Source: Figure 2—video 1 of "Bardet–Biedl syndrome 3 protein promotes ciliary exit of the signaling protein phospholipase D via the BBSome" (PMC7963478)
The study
The authors use the green alga Chlamydomonas reinhardtii to study how the small GTPase BBS3 and the BBSome, a protein complex that acts as a cargo adaptor for intraflagellar transport (IFT, motor-driven trains running along the cilium between base and tip), reach and behave in cilia, and how they affect a signalling protein there.

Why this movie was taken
It is the control half of a pair; the companion movie shows the same fusion protein in bbs1-1, a mutant lacking the BBSome subunit BBS1. Here the cells are CC-125 (wild-type strain) expressing BBS3 tagged at its C-terminus with yellow fluorescent protein (BBS3::YFP). Live total internal reflection fluorescence (TIRF) imaging, 100×/1.49 NA objective, single channel shown in grey; bright signal is BBS3::YFP. The caption says cilia are filmed. One panel, about 15 frames per second, played in real time. No clock, scale bar or labels are printed in the frames; the file contains repeated frames (about 131 distinct of 261).

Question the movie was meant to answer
How is BBS3::YFP distributed along cilia of wild-type cells, and does it move there, and if so in what manner?

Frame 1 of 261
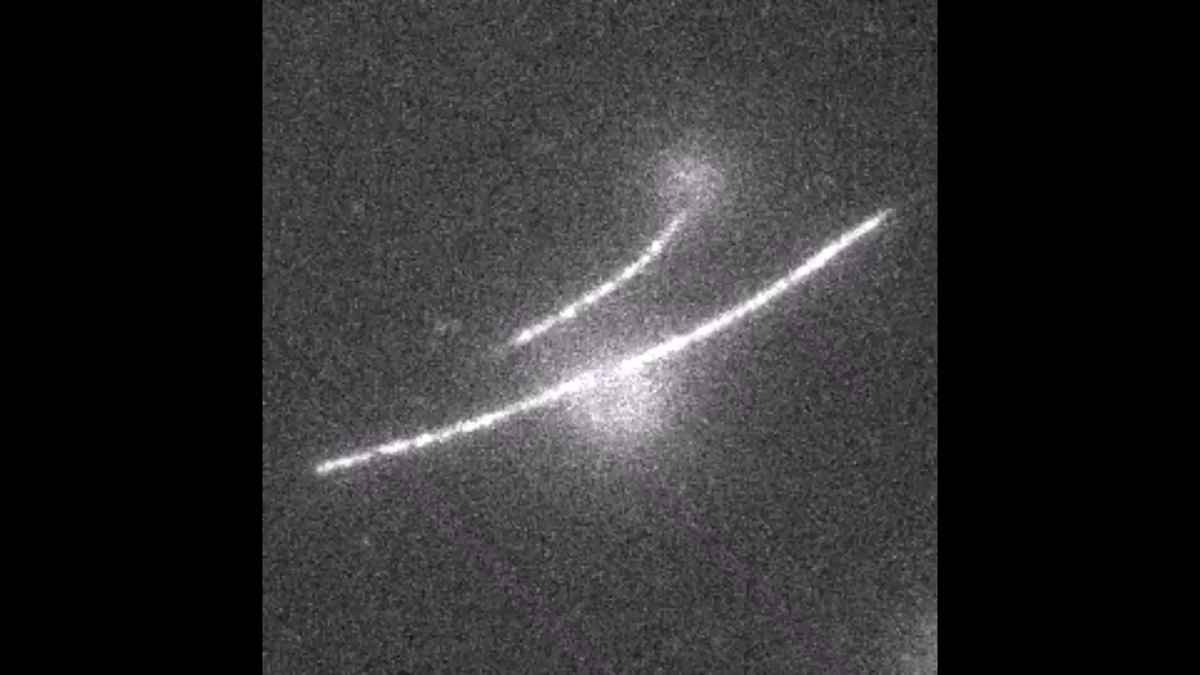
BBS3::YFP has entered the cilia of these wild-type cells and occupies nearly their whole visible length. *Chlamydomonas* carries two cilia, each a microtubule axoneme wrapped in membrane. When they lie flat on the coverglass, TIRF excites only the thin layer next to the glass, so the cilia are sharp while the cell bodies remain out-of-focus glows, perhaps with some chloroplast autofluorescence. The long pair probably belongs to one cell, its cilia extending in opposite directions from a short gap beside the hazy body, where the bases would lie. A second cell shows one cilium leading away from its own glow; its partner is probably out of the evanescent field.

From other work, kinesin-2 carries IFT trains to the tip and dynein carries them back, while the BBSome rides some trains and links membrane proteins to them for export. GTP-bound BBS3 binds membrane and can recruit the BBSome. The movie tests whether BBS3 travels like this cargo or spreads by diffusion.

Here the signal is mostly continuous with brighter beads, clearest in the second cell's cilium. The beads could be BBS3 concentrated on trains, with the continuous part being a diffusing or membrane-associated pool, but uneven contact with the glass could also bead the signal. One frame cannot show movement.

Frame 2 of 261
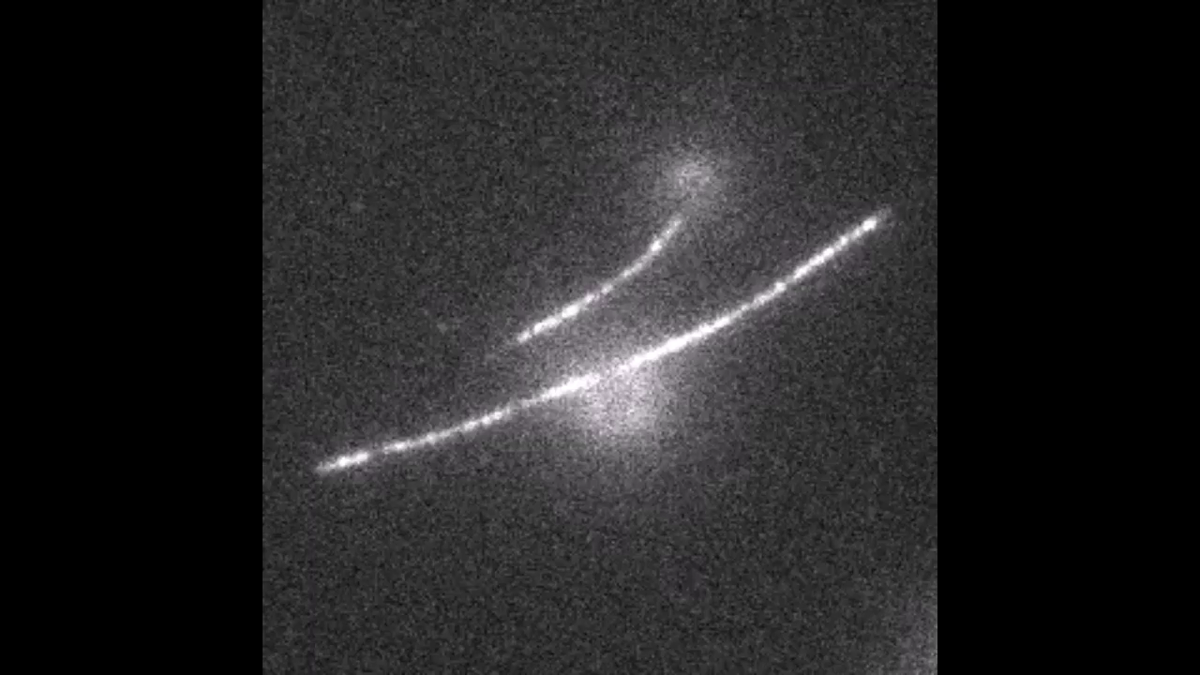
BBS3::YFP keeps its distribution along the cilia, and most of its fine pattern survives the roughly 0.07 s between these two images. The axonemes hold the same course, so the cilia have not visibly moved, bent or changed length. Many beads recur at the same places in all three cilia. The dim stretch behind the tip region of the left cilium was already dim in the first image; an interruption nearer its base is new.

Both the cilia and the background are dimmer than in the first image, so the whole picture has darkened and some beads differ for that reason alone. At IFT speeds known from *Chlamydomonas* (about 2 µm/s outward and 3 µm/s inward, PMC5703605), a train would advance only 0.13–0.2 µm in this time. A pattern that mostly stays put therefore allows slow transport, diffusing BBS3 or fixed differences in contact with the glass. No particle can yet be followed or given a direction.

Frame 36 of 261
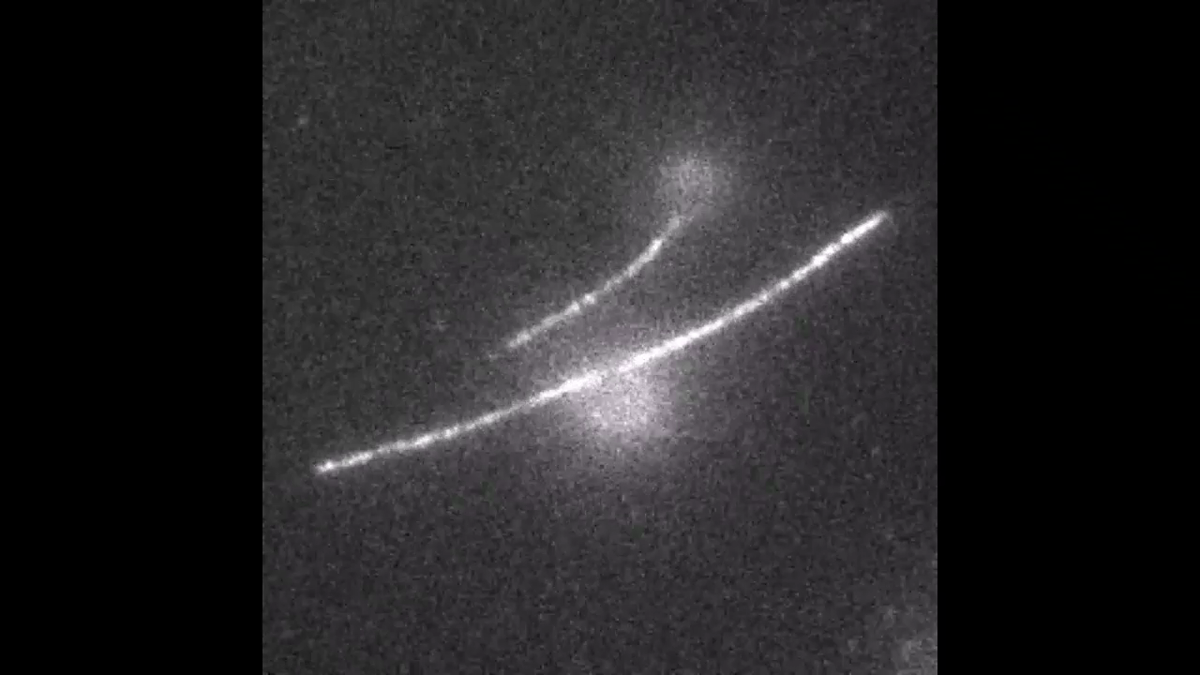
BBS3::YFP stays spread along still axonemes, and its brightest and dimmest places stay put over about 1.1 s of real time (17 new images at 15 per second). In the left cilium, the dim stretches behind the tip and near the base flicker from image to image but remain dim on average, and the bright stretch between them remains bright. Such fixed sites fit uneven contact with the glass, or BBS3 held locally, better than a procession of passing trains.

At typical IFT speeds a train would cover 2–3 µm in this time, so BBS3-rich trains should draw slanted paths through the successive images. None stands out. The flicker on top of the fixed pattern has no clear direction, as expected if many BBS3 molecules diffuse at random, although camera noise contributes.

The second cell's cilium dims by roughly a tenth and the left cilium's inner half somewhat more, so the fading is not special to the second cell. Gradual bleaching could explain both; the right cilium is too close to display saturation for a similar loss to show.

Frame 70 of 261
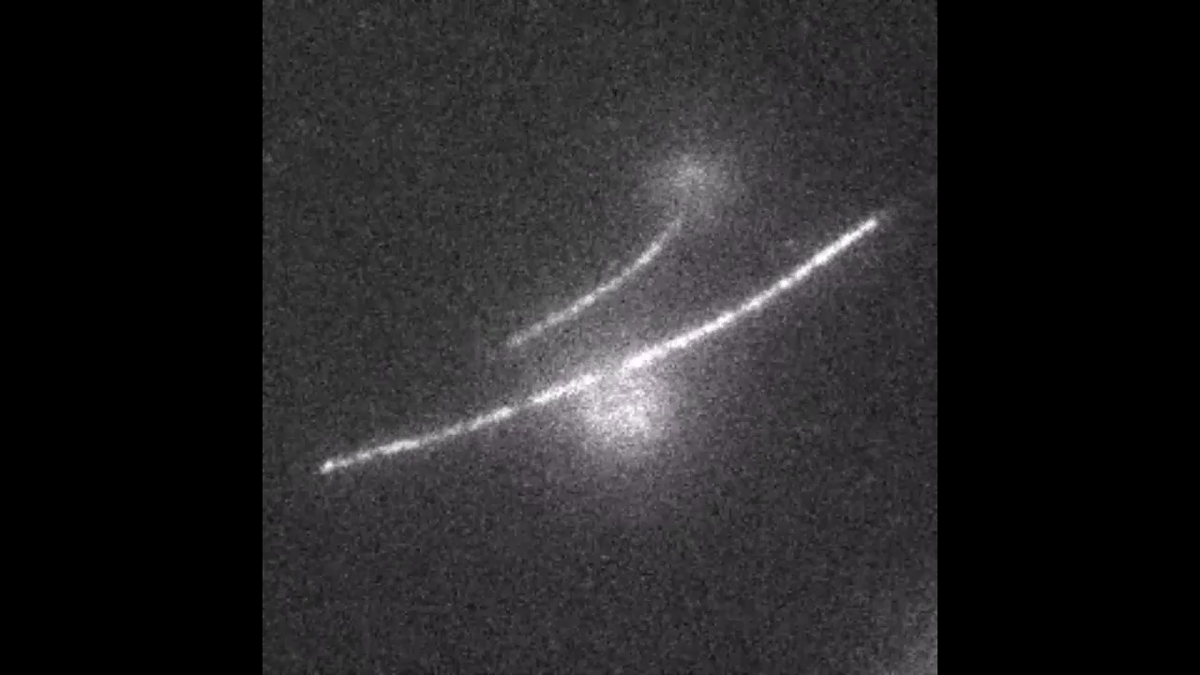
BBS3::YFP continues to fill all three cilia without forming a traceable moving train, while its signal slowly declines. The second cell's cilium flickers by roughly 7% from image to image, with larger local swings in its distal part, on top of a steady fall of about an eighth over this 1.1 s. The left cilium's outer half loses roughly a sixth in the same time. A shared decline in two cells resting separately on the glass is probably bleaching, while the brief distal swings could be slight lifting of the tip.

In the left cilium, the break near the base keeps its place. It flickers, but it does not travel, so a small local lift or a place poorer in BBS3 explains it better than gaps between passing trains. The axonemes hold their course, so ciliary movement is not reshaping the pattern. A diffusing pool remains compatible with what is seen, whereas directed transport has no positive support yet.

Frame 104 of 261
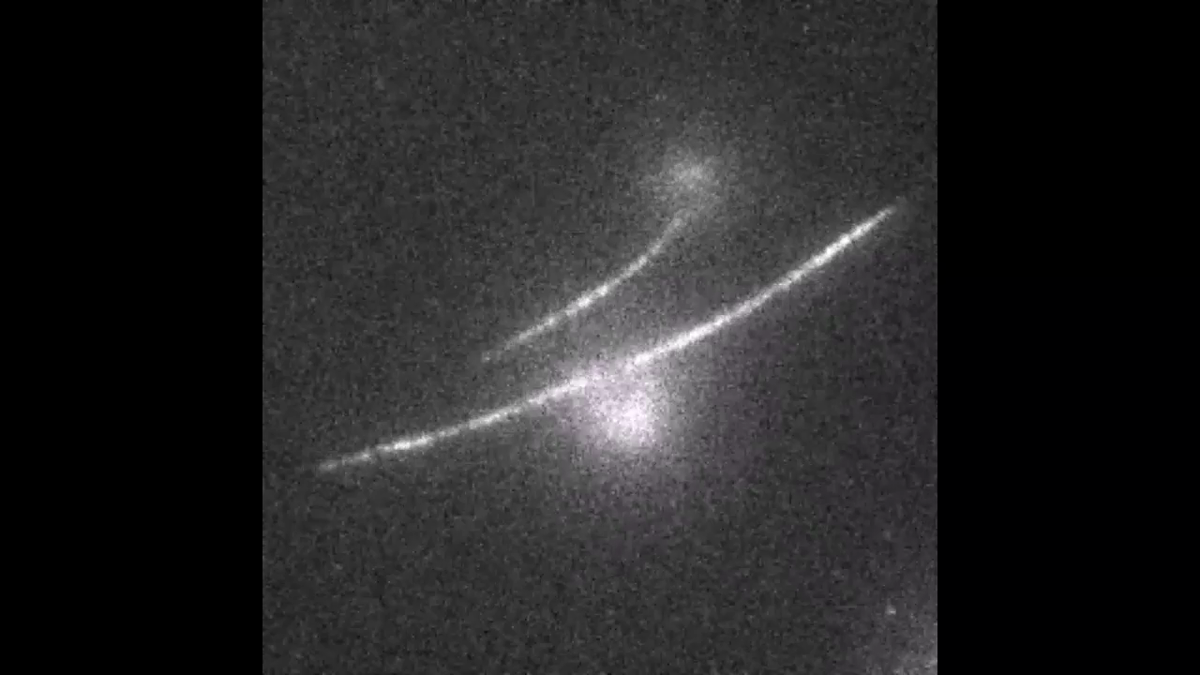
BBS3::YFP remains distributed along steady cilia, and its beads still flicker at established sites instead of travelling. In the right cilium, the compact bead that stands out mid-length lies where the signal was already locally bright from the start, beside a fixed dim stretch, so it is better read as one place brightening than as an arriving train. In the left cilium, the tip patch and the bright stretch behind it vary in strength while the dim gap between them persists. With beads becoming clearer, a train moving at 2–3 µm/s would cross about 2–3 µm in these 1.1 s; no such path is evident.

The right cilium's visible end and the second cell's cilium reach slightly farther out, by a few tenths of a micrometre on average and more in single images. Ciliary growth is far too slow for this, so dim distal segments have probably settled onto the glass. The left end stays put, arguing against gliding of the whole cell. All three cilia continue to dim, by roughly 5–20%.

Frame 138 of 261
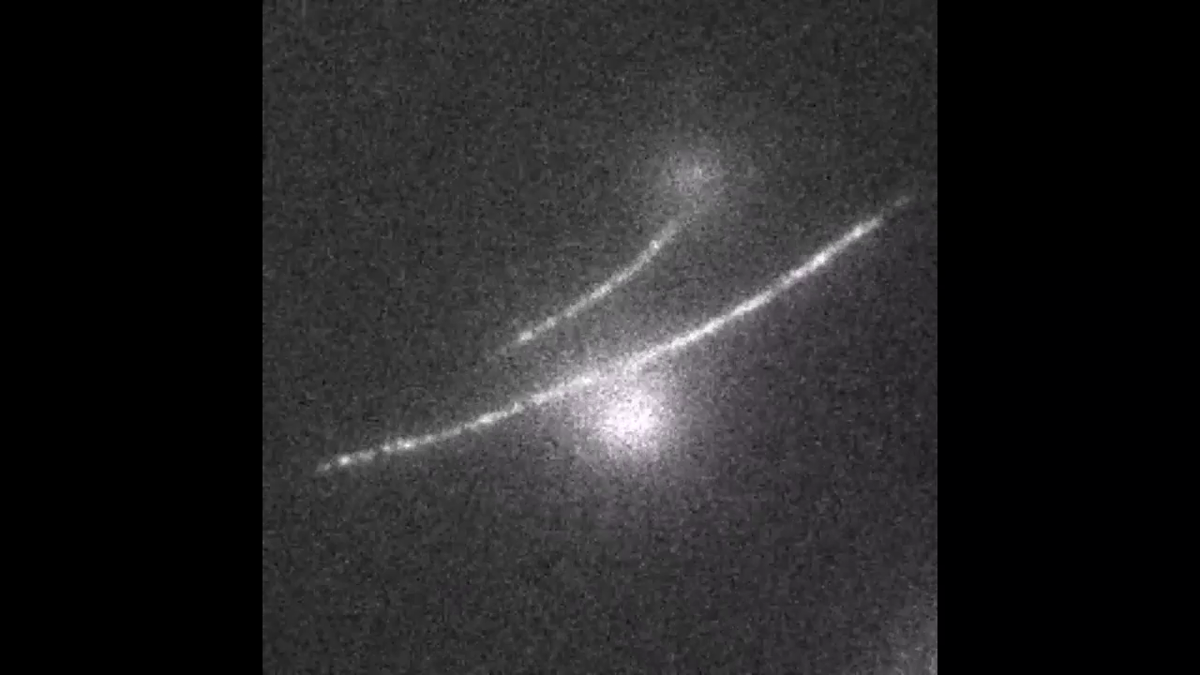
BBS3::YFP gives no continuous outward path in the second cell's cilium, although its beads might suggest one. The compact bead near the base, next to the hazy cell body, occupies a spot that has been bright since the start. Spots farther out brighten at different moments, but the steps between them would need about 4 µm/s and then roughly 10 µm/s, and the basal bead is still in place meanwhile. These are therefore probably separate local brightenings, not one kinesin-2-driven train.

The same holds in the long pair. The right cilium's mid-length spot keeps one place, again a site that was bright before, and the left cilium's pattern looks more broken while its signal drops by about 15%. A weakening signal against unchanged noise makes beads look sharper without any change in BBS3. What remains is a broad pool with fixed bright sites and flicker of no clear direction. That fits diffusion along the cilium, with contact or local holding adding the fixed pattern.

The pair's body glow keeps growing while the second cell's does not.

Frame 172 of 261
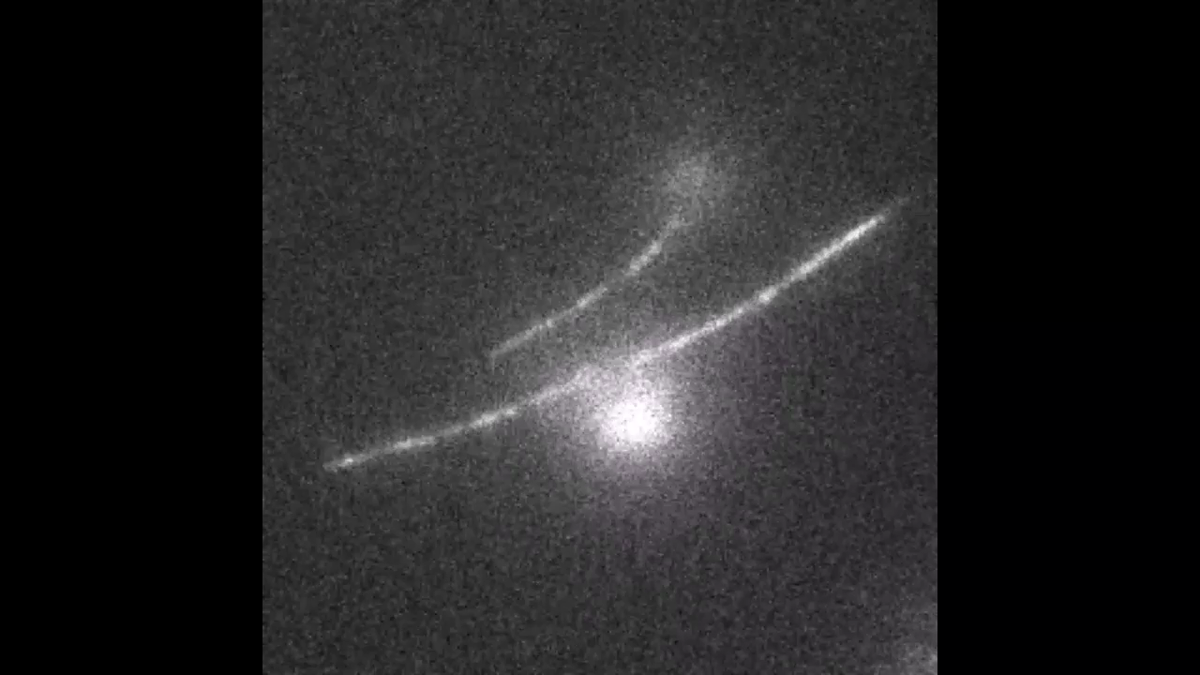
BBS3::YFP keeps brightening at recurrent sites, with no train moving through them. In the long pair's right cilium, the outer bead that appears, fades and returns sits at a spot that has been brighter than its surroundings from the first images. The left cilium's mid-length spot likewise belongs to its standing pattern.

The strongest brief event is in the second cell's cilium: a compact mid-length bead flares for about 0.1–0.2 s near a site that was already slightly bright, then is gone without having shifted. A bead near the visible end was already present beside it, so the two are separate. A small BBS3 cluster touching down or leaving the evanescent field would explain so short a flare; an IFT train should instead have moved 0.2–0.5 µm and then continued along the axoneme.

The pair's body brightens further while all three cilia dim by about 10–15%, continuing the shared decline. The body may be settling toward the glass, or its chlorophyll fluorescence may be rising; protein export cannot be inferred.

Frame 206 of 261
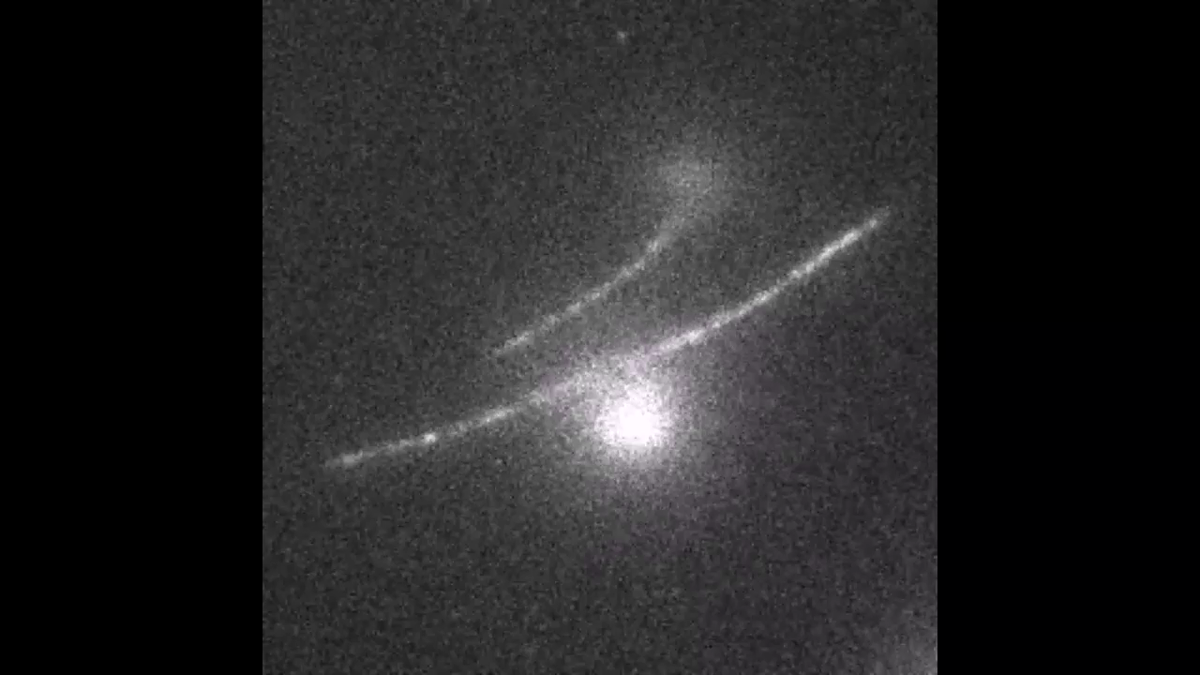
BBS3::YFP stays spread along steady axonemes, and the bead patterns give no secure inward transport. In the right cilium, mid-length brightenings occur at separate places in successive moments, but the images between them show no connecting path, so dynein-driven return is not demonstrated. The dense outer spot is one of this cilium's lasting bright sites. Its loss of contrast is a flicker on a place that has been bright all along.

The compact bead mid-length in the otherwise dim left cilium is likewise at an established site, where a fainter bead lay earlier. It stands out because the surrounding signal has fallen to less than half its starting level, not because BBS3 has newly gathered there. Brief concentration of a small BBS3 cluster is possible, but it vanishes in the next image with no visible departure in either direction.

The pair's body glow grows further and increasingly masks the ciliary bases, so entry and exit there cannot be judged.

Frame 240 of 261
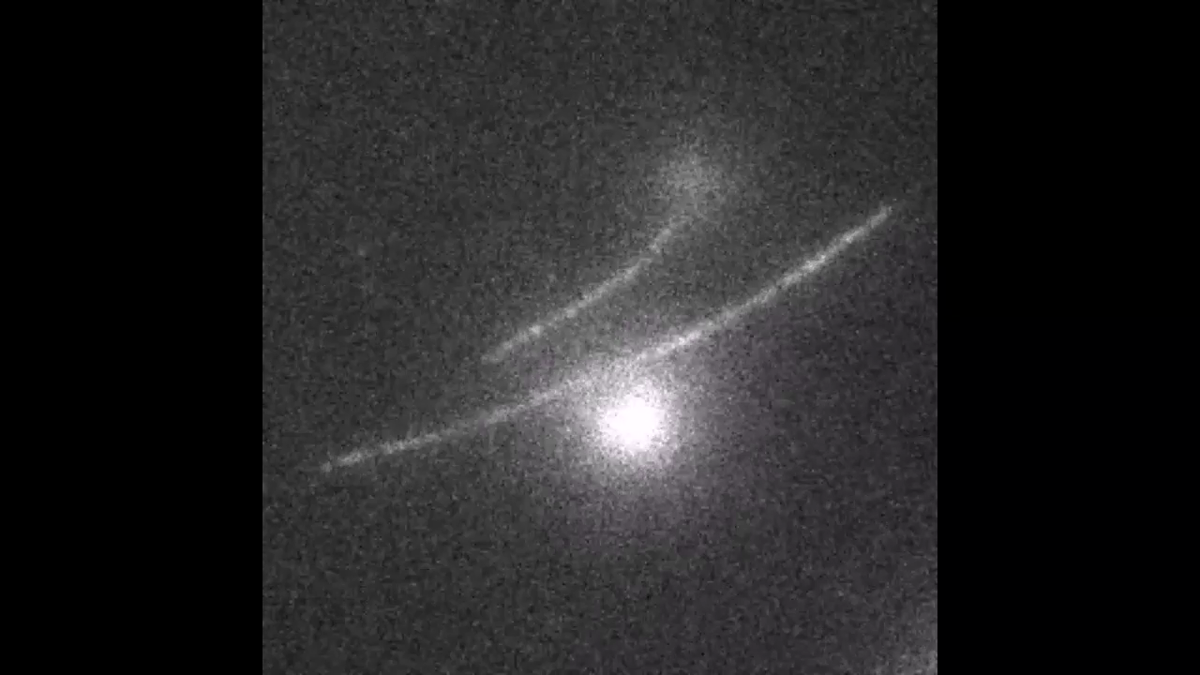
BBS3::YFP again brightens at fixed places along the left cilium of the long pair. The compact bead near the base flickers at one spot, strongly in some images and weakly in others, and never leaves it. Spots farther out brighten meanwhile at their own places. No image sequence carries a bead from one to the other, so an outward kinesin-2-driven run is not supported.

The left cilium's overall signal falls by about a sixth in this interval and is now under 40% of its starting level. The right cilium loses about a fifth, and the second cell's cilium has also faded to under half. Because cilia of two cells fade together while the background holds level, bleaching is the likeliest main cause; the dimmer, more even look of the left cilium follows from it. The second cell's distal end flickers, probably with slight tip lift. Both axonemes of the pair stay steady, which makes ciliary movement an unlikely source of the bead changes.

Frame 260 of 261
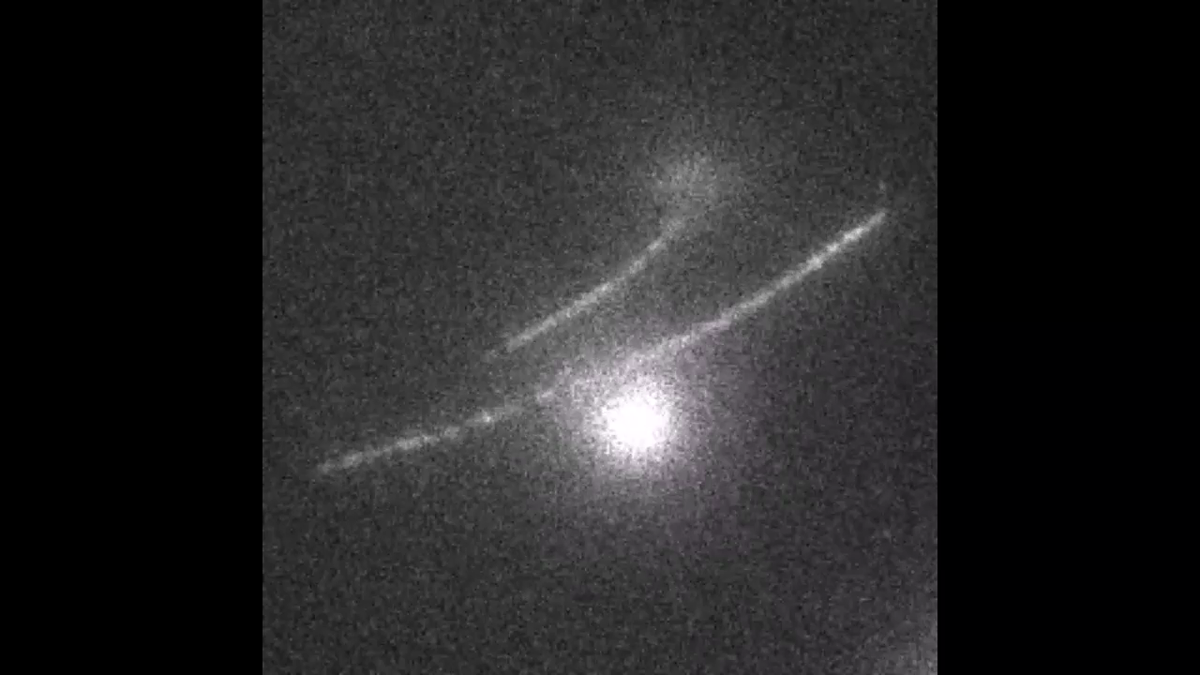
BBS3::YFP brightens once more at an established spot in the inner half of the left cilium, without travelling and without any clear recovery of the cilium as a whole. The left cilium's total signal stays at just over a third of its starting level; only its local contrast has risen. The bead occupies the place that has been bright since the first images, so the lack of movement reflects a fixed site and not a train seen to stop. Closer contact with the glass or BBS3 held there could produce it.

In the right cilium, the outer concentrations also remain at their earlier sites. The second cell's distal signal fades and partly returns, probably with tip lift.

Overall, BBS3 lies along the whole visible length of these wild-type cilia, as a continuous pool with fixed brighter sites and rapid flicker of no consistent direction. No image series shows it carried steadily toward tip or base. That fits BBS3 spreading mainly by diffusion, although weakly loaded or rare trains could be hidden in so abundant a pool.

